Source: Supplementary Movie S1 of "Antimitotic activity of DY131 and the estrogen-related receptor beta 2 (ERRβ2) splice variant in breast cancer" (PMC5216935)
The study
The authors treat human breast cancer cell lines with DY131 and test what it does to growth, survival, the cell cycle and mitosis.

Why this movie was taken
It is a control for the live imaging of mitosis, using a compound whose effect on mitosis is already known. MCF7 cells stably express histone H2B-GFP (green, marks chromatin). They were held in 100 nM nocodazole for 18-22 h, washed, then released into 10 µM flavopiridol, a cyclin-dependent kinase inhibitor. Spinning disk confocal, 20X objective, 10 planes 1 µm apart per time point. One field on the left, enlarged clock on the right (h:min:s), running from 0 to about 6 h 15 min over 56 frames, so about 7 min apart on average. White arrows mark cells of interest. The scale bar value is not legible.

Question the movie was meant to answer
What happens to the chromatin and nuclei of the marked cells after release into this compound, and when?

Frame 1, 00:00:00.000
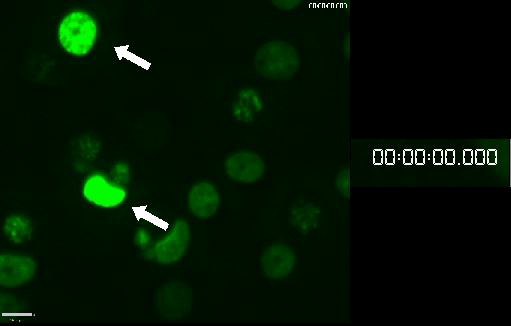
These MCF7 breast cancer cells carry H2B-GFP in their nucleosomes, so the signal reports where the chromatin is and how tightly it is packed. Normally cyclin B-Cdk1 condenses the chromosomes and dismantles the nuclear envelope. Once every kinetochore has attached to spindle microtubules, the checkpoint lets APC/C destroy cyclin B, and the chromatids separate and decondense. Nocodazole removes the microtubules, so the checkpoint stays on and cells accumulate in mitosis. Flavopiridol inhibits Cdk1 directly, so it should force exit even without a working spindle; it also blocks CDK9, and therefore transcription.

At time zero the population is mixed. Many cells are in interphase, with smooth oval nuclei. A few dimmer cells hold coarse, clumped chromatin without a smooth outline, which fits chromosomes scattered by nocodazole, though early exit or dying cells could look similar. The upper marked cell has a round, sharply bounded nucleus with dark gaps, probably nucleoli, so it looks like interphase or at most early prophase. The lower marked cell holds a compact, bean-shaped chromatin mass, either mitotic or an indented nucleus; saturation hides its texture. Small chromatin bodies beside it and beside another nucleus may be micronuclei from earlier faulty divisions, or neighbouring cells.

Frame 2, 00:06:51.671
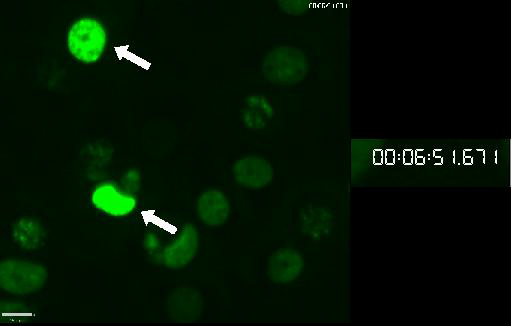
No cell visibly enters or leaves mitosis in these first seven minutes; all the nuclei move together, which is stage drift rather than migration. The upper marked nucleus keeps its smooth edge, and its nucleolus-like gaps remain, one now a little clearer. Its chromatin isn't condensing further, which slightly favours interphase over prophase, though flavopiridol could also hold a prophase cell back by inhibiting Cdk1. The lower marked cell keeps its compact bean of chromatin and the small bodies beside it, so its state is still unresolved.

The dimmer cells with clumped chromatin have not smoothed into round nuclei. In one, the clumps now look more separate around a darker centre, but a small focus change could do that. In other cells, Cdk1 inhibition can start mitotic exit within minutes, but phosphatases must still strip Cdk1 phosphates before chromatin decondenses and envelopes reform. If these cells are mitotic, that remodelling is not yet visible.

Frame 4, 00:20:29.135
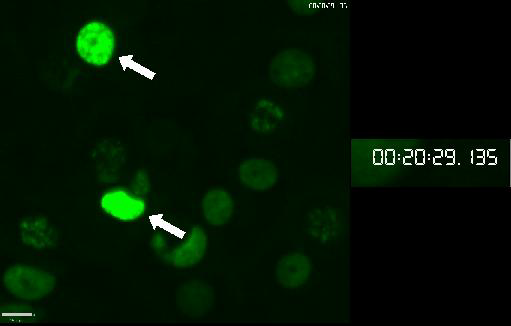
By 20 min the chromatin clumps in some dimmer cells have spread apart without losing their compaction, while neither marked cell changes state. In the lower left cell a tight cluster opens into a wider group of distinct clumps with a dark centre, and its fine-scale contrast rises instead of falling, staying two to three times that of the smooth nuclei. Decondensing chromatin should become more even, so this fits condensed chromosomes being rearranged, perhaps by microtubules regrowing after washout; no tubulin marker shows that. In the cell just above the lower marked one the clumps become dimmer and finer over a wider area, which could be the same spreading or a small focus shift. A third clumped cell keeps distinct clumps around a dark centre. No smooth new nucleus has formed, so no exit caused by Cdk1 inhibition is visible yet.

The upper marked nucleus keeps its rim and gaps; 20 min without condensation strengthens the interphase reading, although a Cdk1-blocked prophase remains possible. The lower cell's chromatin remains one compact, indented mass, with no anaphase separation or visible decondensation, though saturation could hide early loosening.

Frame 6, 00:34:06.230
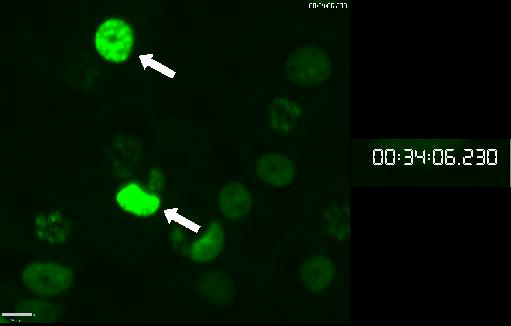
No cell completes mitotic exit by 34 min, and the clumped cells keep their chromatin compact. In the cell just above the lower marked one, the specks fade further toward a dim haze, but no smooth nucleus or rim appears, so loss of focus explains it as well as decondensation. The lower left cell shows coarse, distinct clumps around a dark centre.

In nocodazole-arrested HeLa cells, a Cdk1 inhibitor starts removing Cdk1 phosphates within 5 min (PMC4852720). In the companion DY131 movie, a cell with the same speckled chromatin leaves mitosis undivided by drawing its specks into a tight ball and then swelling into one smooth nucleus, all between about 27 and 61 min. Nothing like that has begun here. Another speckled cell in that movie later divides, so this pattern can be scattered mitotic chromosomes. Strong Cdk1 inhibition therefore looks doubtful if these cells are mitotic, though fragmented nuclei or dying cells are not excluded.

The upper marked nucleus keeps its nucleolus-like gaps and smooth edge, as expected for interphase. The lower one remains a single indented mass, without separation or clear expansion.

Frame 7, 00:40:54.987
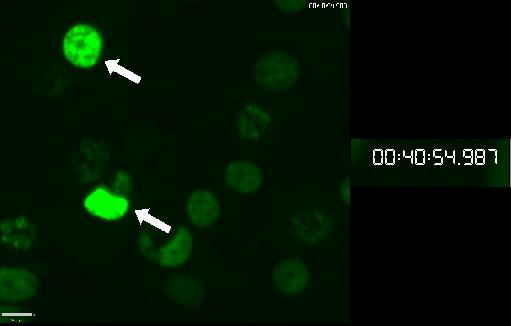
Forty-one minutes after release, neither marked cell has changed state, and the whole field has shifted together. The lower marked cell keeps its single indented chromatin mass, and the upper one keeps its smooth edge and nucleolus-like gaps.

The clumped cells are informative for what they don't do. With nocodazole washed out, microtubules usually regrow within minutes; in the DMSO release movie one cell already has a metaphase plate by 27 min. No clumped cell here shows a plate or separating chromatids, so if they are mitotic, something still prevents their chromosomes from aligning. They also don't smooth into nuclei, as they should if Cdk1 were strongly inhibited.

The upper right clumped cell has softer clumps with more haze between them, which focus could explain over one interval. The lower left cell keeps distinct clumps. A cell now fully in view at the right has fine specks around a dark centre. Mitotic chromosomes arranged around an astral centre can look like this, and so can an irregular, fragmented nucleus; without an envelope or tubulin marker the pattern alone doesn't decide.

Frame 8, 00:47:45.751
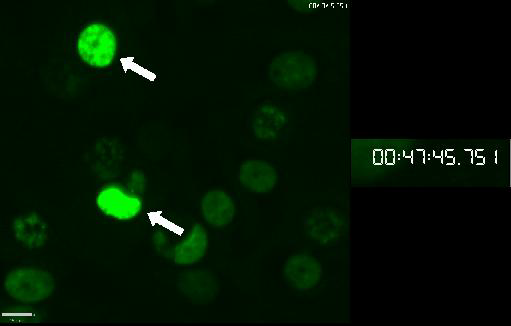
Neither marked cell changes state by 48 min, and the clumped cells still show no progressive decondensation. The lower marked cell keeps one compact, indented chromatin mass. The upper one keeps its smooth edge and nucleolus-like gaps, so it has neither condensed nor broken down its nucleus.

The lower left cell, now fully in view, holds distinct chromatin clumps in a ring around a dark space. The upper right cell's clumps are again separate, so their softening at 41 min was probably focus. The cell above the lower marked one shows faint specks around a dark centre, so its even haze at 34 min is also weak evidence for decondensation.

This stable, ringed arrangement is best matched by scattered mitotic chromosomes: in the companion DY131 movie, cells with the same ring of specks go on either to divide or to leave mitosis as one smooth nucleus. Chromatin clumped by blocked transcription is less likely, because the clumps were already there at time zero. Fragmented nuclei left by slippage during the long nocodazole arrest can't be excluded without an envelope marker.

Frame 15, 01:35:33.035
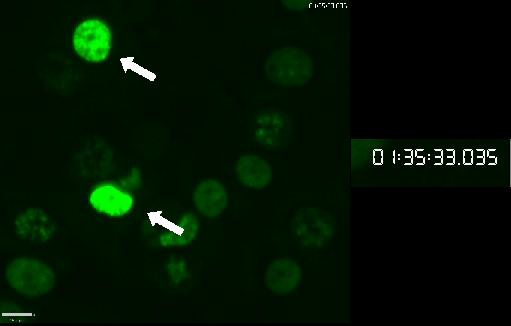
An unmarked cell shows the first abrupt change: it probably enters mitosis. Below the crescent-shaped nucleus, a dim, smooth oval nucleus persists to 1 h 08 min. By 1 h 15 min its chromatin has contracted into a ragged mass about one third as wide in area and twice as bright, and it stays that way. This fits chromosomes condensing as the nuclear envelope breaks down. An apoptotic collapse is less likely, because the mass stays ragged instead of rounding into dense balls. Flavopiridol should block Cdk1-driven entry, so this questions either Cdk1 inhibition or the file's identity.

The crescent nucleus becomes lumpy by 1 h 35 min, perhaps an early prophase, and the small chromatin body beside it has faded over the first hour to almost nothing, through dispersal or loss of focus. The lower marked cell's chromatin becomes rounder as its indentation grows shallower, and a small dark gap, probably nucleolar, emerges late. That favours an interphase nucleus, though slow decondensation or rotation remains possible. The small body beside it turns irregular.

The upper marked nucleus stays smooth-edged with its gaps. The clumped cells remain speckled, without plates or separating chromatids.

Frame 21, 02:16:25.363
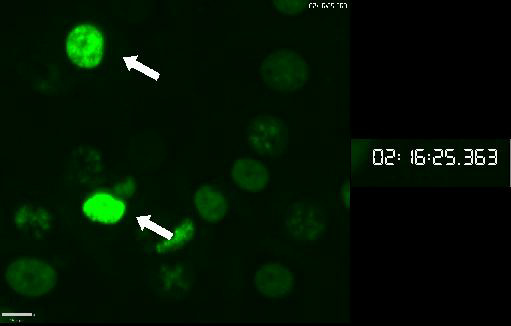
Two unmarked cells now look mitotic. The ragged chromatin below the crescent nucleus opens between 1 h 42 min and 2 h 16 min into a branched, X-like figure, instead of shrinking into the smooth, dense balls typical of apoptosis. Chromosomes aligned on a multipolar spindle often take this form. The crescent nucleus breaks into coarse clumps at 1 h 42 min, then by 1 h 56 min narrows into a brighter, ragged bar that persists, like a plate seen edge-on.

Effective Cdk1 inhibition should prevent such entry, so either inhibition is incomplete or the cells are in paclitaxel; the file posted as the paclitaxel movie is identical to this one, so file order can't settle it. Microtubule poisons including paclitaxel produce multipolar spindles in breast cancer cells (PMC10602348). Without a tubulin marker, abnormal condensation remains possible.

The lower left cell's specks gather into coarser, uneven groups without smoothing, as scattered chromosomes shifting within an arrested cell would. Neither marked cell divides or fragments: the upper nucleus keeps its gaps, and the lower chromatin stays one mass.

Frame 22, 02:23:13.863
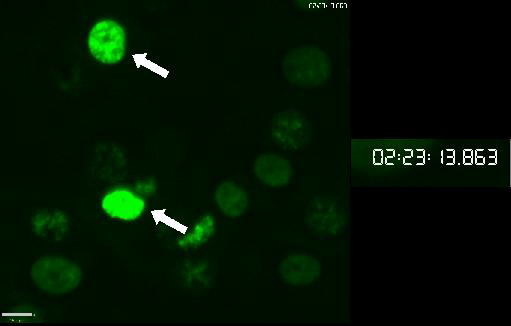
Neither mitotic-looking cell divides or exits over these seven minutes, so whatever holds their chromatin condensed is still acting. The X-like figure keeps its arms, and the bar-like chromatin beside it stays narrow but looks a little more beaded, without splitting into two sets. If these are mitotic cells, a checkpoint kept on by poorly attached kinetochores would explain the delay. Sustained condensation also argues against strong Cdk1 inhibition, which should have reversed it, but seven minutes without anaphase is short even for a normal metaphase.

The upper marked nucleus keeps its smooth edge, its central gap and the same unevenness of chromatin packing as before, so nothing suggests prophase. The lower marked cell keeps one chromatin mass, its small dark gap faint, still favouring an intact nucleus. The small body beside it is dimmer and lumpier, its identity still unclear.

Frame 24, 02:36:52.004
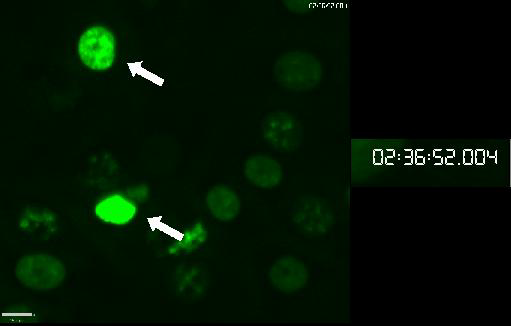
Both mitotic-looking cells stay condensed without separating their chromatin. The X-like figure keeps its branches and has now been compact for 80 to 90 min since its collapse, while the beaded bar has lasted about 40 min without splitting into two sets. In the DMSO release movie, a cell goes from condensation to separated daughters in roughly an hour, so the first cell is already slower than that one. A delay this long fits a checkpoint still sensing poorly attached kinetochores, as on a multipolar or drug-stabilised spindle. With Cdk1 strongly inhibited, the chromosomes should have decondensed by now, so doubt about the treatment grows, though dying cells with abnormally compacted chromatin are not excluded.

The upper marked nucleus keeps its patchy chromatin and smooth edge. The lower marked cell keeps one smooth-edged mass, slightly more pointed and slightly smaller in outline, which turning or mild compression could explain. Its small dark gap is no longer visible, perhaps through focus or saturation, so that gap was weak evidence for a nucleolus. The speckled cells shift in detail but form no plates.

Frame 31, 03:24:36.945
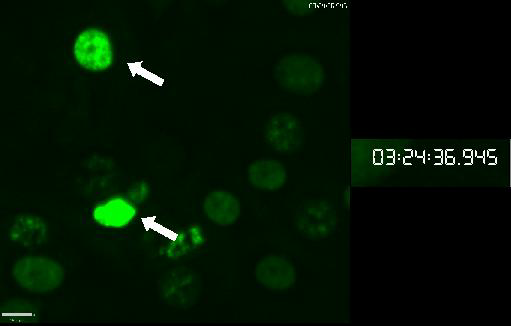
The X-like figure spreads its chromatin without dividing. Its arms blur from about 2 h 57 min, and by 3 h 25 min fine specks and streaks occupy a wider area inside a rounded haze. The chromatin does not smooth, however: its fine-scale contrast stays at least twice that of the interphase nuclei. In the companion DY131 movie, an undivided exit ends in one smooth nucleus within about half an hour. Here, condensed chromosomes moving apart within a still-mitotic cell is the likelier reading, with early slippage possible. Slippage is also usually slow, averaging 14.8 h in Eg5-inhibited cells (PMC4868679). The haze could be unbound H2B-GFP, chromatin outside the focal range or a re-forming nucleus.

The bar beside it breaks into uneven clumps with a widening gap, but these don't form two matched sets as in anaphase. It may be reorganising around more than one aster. The lower left cell keeps its distinct specks.

The upper marked nucleus keeps its smooth edge and gaps; the lower remains one bright, angular mass, about a tenth smaller than at 2 h 16 min for much of this interval, neither dividing nor visibly decondensing.

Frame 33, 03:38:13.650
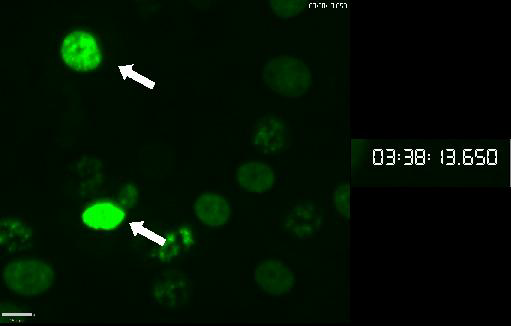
The former X-like figure keeps spreading without dividing or smoothing. A few fine streaks persist to 3 h 31 min, and by 3 h 38 min its chromatin is mostly small specks in a rounded area, much like the cells that were speckled from the start. The specks remain as sharp relative to their surroundings as before, so this fits condensed chromosomes scattering in a persistent, unsuccessful mitosis better than chromatin decondensing. Tiny envelopes rebuilt around scattered groups would look similar at this resolution, and chromatin clumping under blocked transcription remains an alternative.

The former bar still holds coarse clumps in two unequal groups that move no farther apart, so this isn't anaphase.

The lower marked cell's chromatin loses its angular corners and becomes a smooth, lens-shaped oval at about the same size. This suits an intact nucleus relaxing its outline or turning, rather than chromosomes decondensing, though saturation hides the interior. The upper marked nucleus keeps its edge and patchy texture.

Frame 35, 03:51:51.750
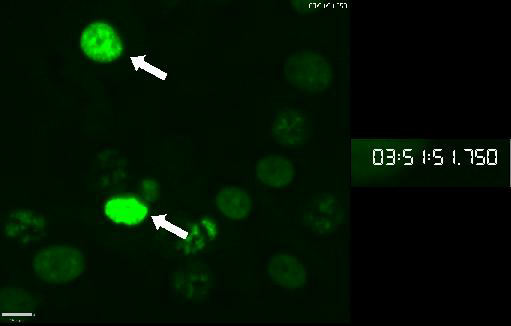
No cell divides or completes exit by 3 h 52 min; the arrested cells keep rearranging their chromatin. The former X-like figure draws some specks into short, sharper streaks meeting at an angle, so its chromatin is still compact enough to move as discrete pieces. That argues against steady decondensation after an undivided exit, although these streaks could also be bundles within an irregular nucleus. The former bar keeps two unequal, clumped groups that neither separate further nor round up into daughter nuclei, again arguing against anaphase.

The lower marked cell stays one bright lens of nearly constant size. Its lower edge looks finely scalloped at 3 h 52 min, but similar small dents came and went along that edge in earlier hours, so this isn't a sign of condensation or envelope breakdown. An intact nucleus with slight wrinkles or patchy chromatin at its rim would look like this; saturation still hides the interior.

The upper marked nucleus keeps a smooth edge with patchy chromatin. Its central gap is less distinct in the latest frame, which a focus change could explain.

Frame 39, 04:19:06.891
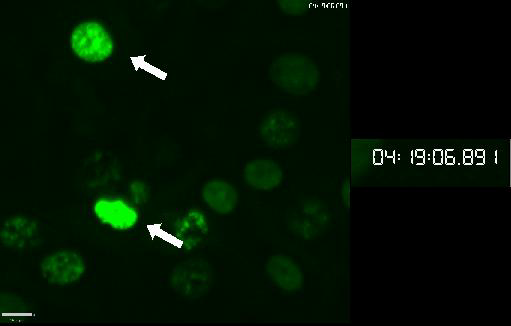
Another interphase nucleus begins to condense its chromatin. The smooth oval nucleus near the lower left cell shows slight texture at 4 h 12 min. By 4 h 19 min it is smaller, brighter and filled with coarse granules. Nearby smooth nuclei stay smooth, so focus alone is unlikely to explain this. It looks like prophase: in the companion DY131 movie, a nucleus passes through the same granular stage just before its chromosomes gather. Strong Cdk1 inhibition should prevent this, though early death or blocked transcription could also clump chromatin.

The former bar's two groups draw together into a clumped arc around a dark centre, which again rules against anaphase. Chromosomes arranged around an aster, without stable bipolar attachment, would look like this; fragments of a re-forming nucleus are the alternative. The upper right and lower left speckled cells shift their specks but keep them distinct, so neither is rebuilding a smooth nucleus.

The lower marked cell keeps one mass with a shallow notch in its lower edge; saturation still hides the interior. The upper marked nucleus stays smooth-edged and patchy.

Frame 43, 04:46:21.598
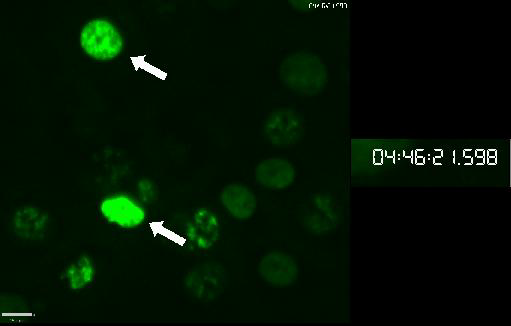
The nucleus near the lower left cell appears to enter mitosis. Its granular chromatin loses the smooth oval outline by 4 h 26 min, draws into a compact, lobed mass by 4 h 33 min, and stays small, bright and ragged to 4 h 46 min. Granules first, then loss of the outline, then gathering fit prophase condensation followed by envelope breakdown and chromosome collection, probably by microtubules. Dying nuclei can also shrink this fast, but no smooth, dense balls form. It is the third such condensation, which makes effective Cdk1 inhibition harder to accept and keeps the paclitaxel identity open.

The former bar settles into beaded clumps around dark spaces, now resembling the older speckled cells. Condensed chromosomes ringed around more than one aster would give this, as drug-stabilised microtubules can cause. The beads have not smoothed, so mitotic exit is not shown, though a fragmented nucleus remains possible.

The lower marked cell's notch fills in while its edge stays slightly uneven, so the notch was probably reversible reshaping, not envelope breakdown. The upper marked nucleus keeps its smooth edge, with gaps somewhat clearer, so it still looks intact.

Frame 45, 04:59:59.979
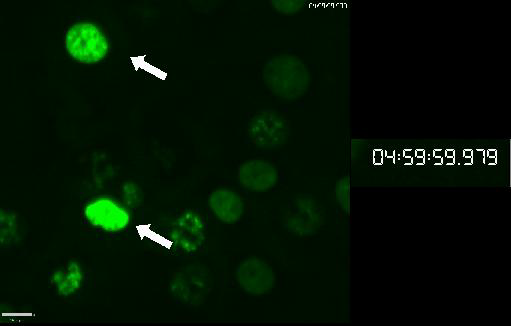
The newly condensed cell near the lower left stays condensed, and its chromatin opens into lobes. A cleft appears by 4 h 53 min, and by 5 h 00 min two or three unequal arms meet at a common base. The first cell to condense made a similar branched figure, which would fit chromosomes pulled toward more than two spindle poles. The arms remain joined, so this isn't anaphase, and they have not rounded into dense apoptotic balls. Without a tubulin marker, uneven chromosome scatter is equally possible.

The former bar keeps bright beads around two dark spaces, a figure-of-eight that fits chromosomes ringed around two asters. It neither aligns into a plate nor smooths into a nucleus, so continued mitotic arrest is likelier than exit. The speckled cell at the far right loses its brightest streaks in one frame, but its overall contrast hardly changes, so focus is the simplest explanation.

The lower marked cell shows a shallow notch again without losing chromatin or splitting, consistent with reversible reshaping. The upper marked nucleus stays smooth-edged and patchy: five hours without division or breakdown.

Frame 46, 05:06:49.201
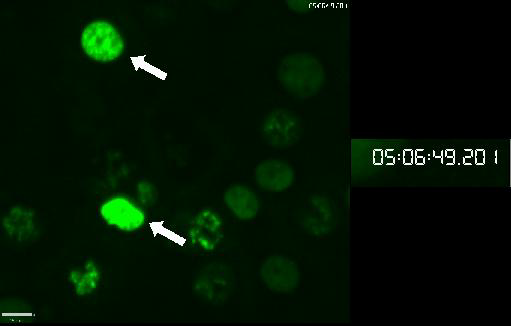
No cell divides or completes mitotic exit over these seven minutes. The most recently condensed cell, near the lower left, keeps its chromatin in compact, unequal lobes joined at a common base, about 35 min after it first gathered. That is too short to show an arrest: in the DMSO release movie, a cell needs roughly an hour from condensation to separation. But that control cell has most of its chromosomes in a plate by this stage or soon after, whereas the persistent branching here, with no plate forming, fits chromosomes held by an abnormal or multipolar spindle. The lobes haven't rounded into the smooth, dense balls of apoptosis.

The former bar keeps beaded clumps around dark spaces, so its chromatin is still compact and is not smoothing. The far right cell shows brighter streaks again, confirming that its specks persist.

The lower marked cell keeps its shallow notch and single mass, with saturation still hiding the interior, and the upper marked nucleus stays smooth-edged and patchy. Neither shows a mitotic transition.

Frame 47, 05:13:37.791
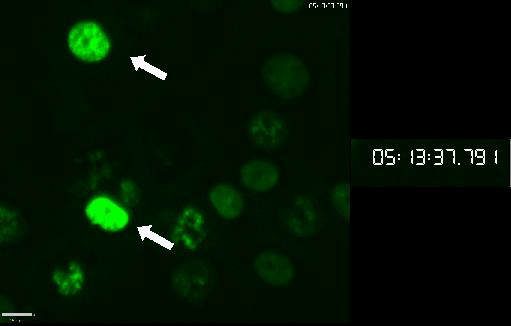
No cell divides over these seven minutes, and the small changes are within what a focus shift could produce as the whole field drifts. The newest condensed cell, near the lower left, keeps its lobes joined about 40 min after gathering, with a slightly wider cleft. Its arms seem to be opening, while their beads stay as sharp as before, so the chromosomes are not visibly decondensing. The former X-like figure shows one or two short streaks in a rounded haze. Its contrast has held steady for hours, so the haze is not spreading at the expense of the condensed pieces, and a completed exit is not shown.

The lower marked cell again shows a small dark gap within its bright chromatin, and its shallow notch persists. A gap that returns after hours fits a nucleolus in an intact interphase nucleus hidden by saturation, although it remains weak evidence. The upper marked nucleus keeps its smooth edge, with its central gap a little clearer. The former bar keeps its clumps around two dark spaces.

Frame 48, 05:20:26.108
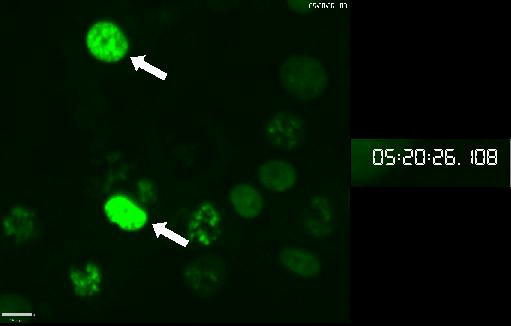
No cell divides or exits mitosis over these seven minutes. The newest condensed cell, near the lower left, keeps its chromatin joined at the base, now with two clearer arms around an open cleft. About 47 min after gathering, it has neither formed a plate nor separated its chromatids, and its chromatin is no smoother than before. The former X-like figure keeps short streaks within its rounded haze at much the same contrast, so it is neither recovering a plate nor completing exit. The former bar keeps beaded clumps around dark spaces.

The lower marked cell keeps a faint dark gap and shallow notch in one mass, modestly supporting an intact nucleus with a nucleolus. The upper marked nucleus stays smooth-edged and patchy.

The smooth interphase nucleus at the lower right moves relative to its neighbours and looks more elongated, probably through cytoskeletal pulling or rotation; its chromatin doesn't condense.

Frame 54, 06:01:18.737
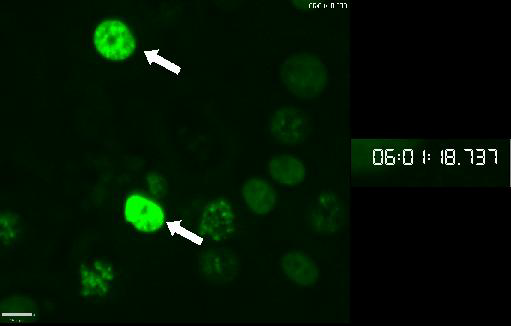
The newest condensed cell, near the lower left, opens into a branched figure without dividing. By 5 h 41 min its lobes have become four arms meeting at a centre, like the X-like figure of the first cell, and by 6 h 01 min the arms are shorter and more beaded. The beads stay sharp, nearly 90 min after gathering, with no plate or matched sets. This fits chromosomes held toward several poles in a delayed mitosis.

The former X-like figure gathers chromatin back into a short, brighter central streak between 5 h 41 min and 6 h 01 min. Rejoining condensed pieces argues against a completed exit. The former bar's coarse clumps become finer specks filling a rounder outline, still far from smooth: chromosomes spreading, or slow decondensation. The speckled cell above the lower marked one fades almost completely, through dispersal or loss of focus.

The lower marked cell's dark gap becomes clearer as its outline enlarges, by about a fifth since 3 h 38 min, strengthening the case for a nucleolus in an intact interphase nucleus. The upper marked nucleus keeps its smooth edge and a clearer central gap. Neither divides or fragments.

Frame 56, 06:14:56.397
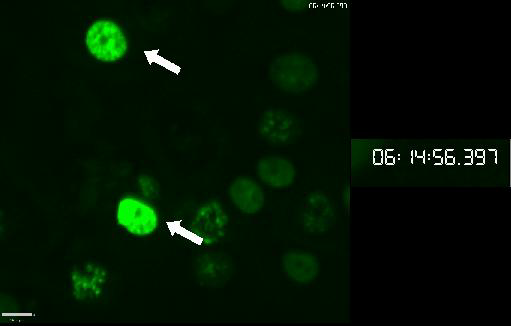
The newest condensed cell, near the lower left, stays condensed and undivided. Its short arms give way to smaller, more separate beads by 6 h 15 min, about 100 min after they gathered, with no plate or matched sets. The beads remain sharp, so chromosomes scattering in a delayed mitosis is likelier than decondensation, though the start of slippage is not excluded. The former bar keeps specks around a dark centre, and the former X-like figure keeps a bright centre in its haze. Neither has rebuilt a smooth nucleus in the four to five hours since it condensed.

The lower marked cell's dark gap persists in one smooth-edged mass, and the upper marked nucleus keeps its rim and central gap. Both were therefore probably in interphase throughout: over six hours neither divides, fragments or visibly enters mitosis. Cdk1 inhibition could explain that, but so could ordinary interphase. Three unmarked cells condensed and none divided or smoothed, which fits prolonged, failed mitoses, as under paclitaxel, better than strong Cdk1 inhibition. Without spindle or envelope markers, the treatment's identity stays unproven.

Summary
H2B-GFP reports chromatin packing. Cdk1 normally drives chromosome condensation and envelope breakdown; its loss, with phosphatase activity, allows exit. Nocodazole blocks division through the spindle checkpoint, and flavopiridol should force exit by inhibiting Cdk1.

At time zero the population is mixed: smooth interphase nuclei, plus dimmer cells with speckled chromatin, most likely scattered mitotic chromosomes. Both marked cells keep one chromatin mass throughout. Three unmarked nuclei instead compact and never divide. The first collapses between 1 h 08 and 1 h 15 min, is X-like by 2 h 16 min, spreads into specks and streaks in a haze from about 2 h 57 min, and partly regathers near 6 h. The crescent nucleus is a bar by 1 h 56 min, clumped by 3 h 25 min and beaded around dark spaces by 4 h 46 min. The third turns granular at 4 h 19 min, compacts by 4 h 33 min and is four-armed by 5 h 41 min. None smooths into a nucleus: their fine-scale contrast stays two to three times that of interphase nuclei. In the DMSO and DY131 movies, cells that leave mitosis become smooth within about half an hour. Prolonged, failed mitosis is the likeliest reading; slippage into fragmented nuclei, or early death, is possible.

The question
Partly answered. Neither marked cell divides, fragments or visibly enters mitosis in 6 h 15 min. The upper nucleus keeps its smooth edge and nucleolus-like gaps, so it was probably in interphase throughout. The lower chromatin is bean-shaped at 0 and 48 min, angular at 3 h 25 min, and a smooth oval with a dark gap at 6 h 15 min, when its outline is about 14% larger than at the start. It was probably an indented interphase nucleus that rounded up, but early saturation means slow decondensation after mitotic exit cannot be excluded. No sharp time of exit can be given. New condensations and persistent specks argue against strong Cdk1 inhibition and suit paclitaxel better. The file posted as the paclitaxel movie is identical to this one, so neither file order nor comparison with it can settle the identity.

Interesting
1. Three cells enter a mitosis-like state, make branched or ringed figures, and stay undivided for about 100 min to 5 h. Drug-stabilised microtubules forming several poles or asters could keep the checkpoint on. Fairly sure of the sequence, less of the cause. Test: image tubulin and cyclin B1 reporters, with an APC/C inhibitor and a checkpoint inhibitor, in each drug.

2. Speckled chromatin persists for hours, and the condensing cells end up similar. It could be scattered condensed chromosomes, many small envelopes around chromosome groups, or chromatin clumped by blocked transcription. The first is favoured, since similar cells in the DY131 movie still divide or exit. Test: lamin and nuclear-import reporters, and a selective CDK9 inhibitor.

3. The lower marked nucleus loses its indentation over hours beside a persistent small chromatin body, and its outline enlarges by about 30% after a minimum near 2 h 45 min. Regrowing microtubules, release from a neighbour pressing on it, or growth might reshape it; rotation could mimic this. Low confidence. Test: three-dimensional imaging with lamin, tubulin and membrane markers, with or without nocodazole washout.

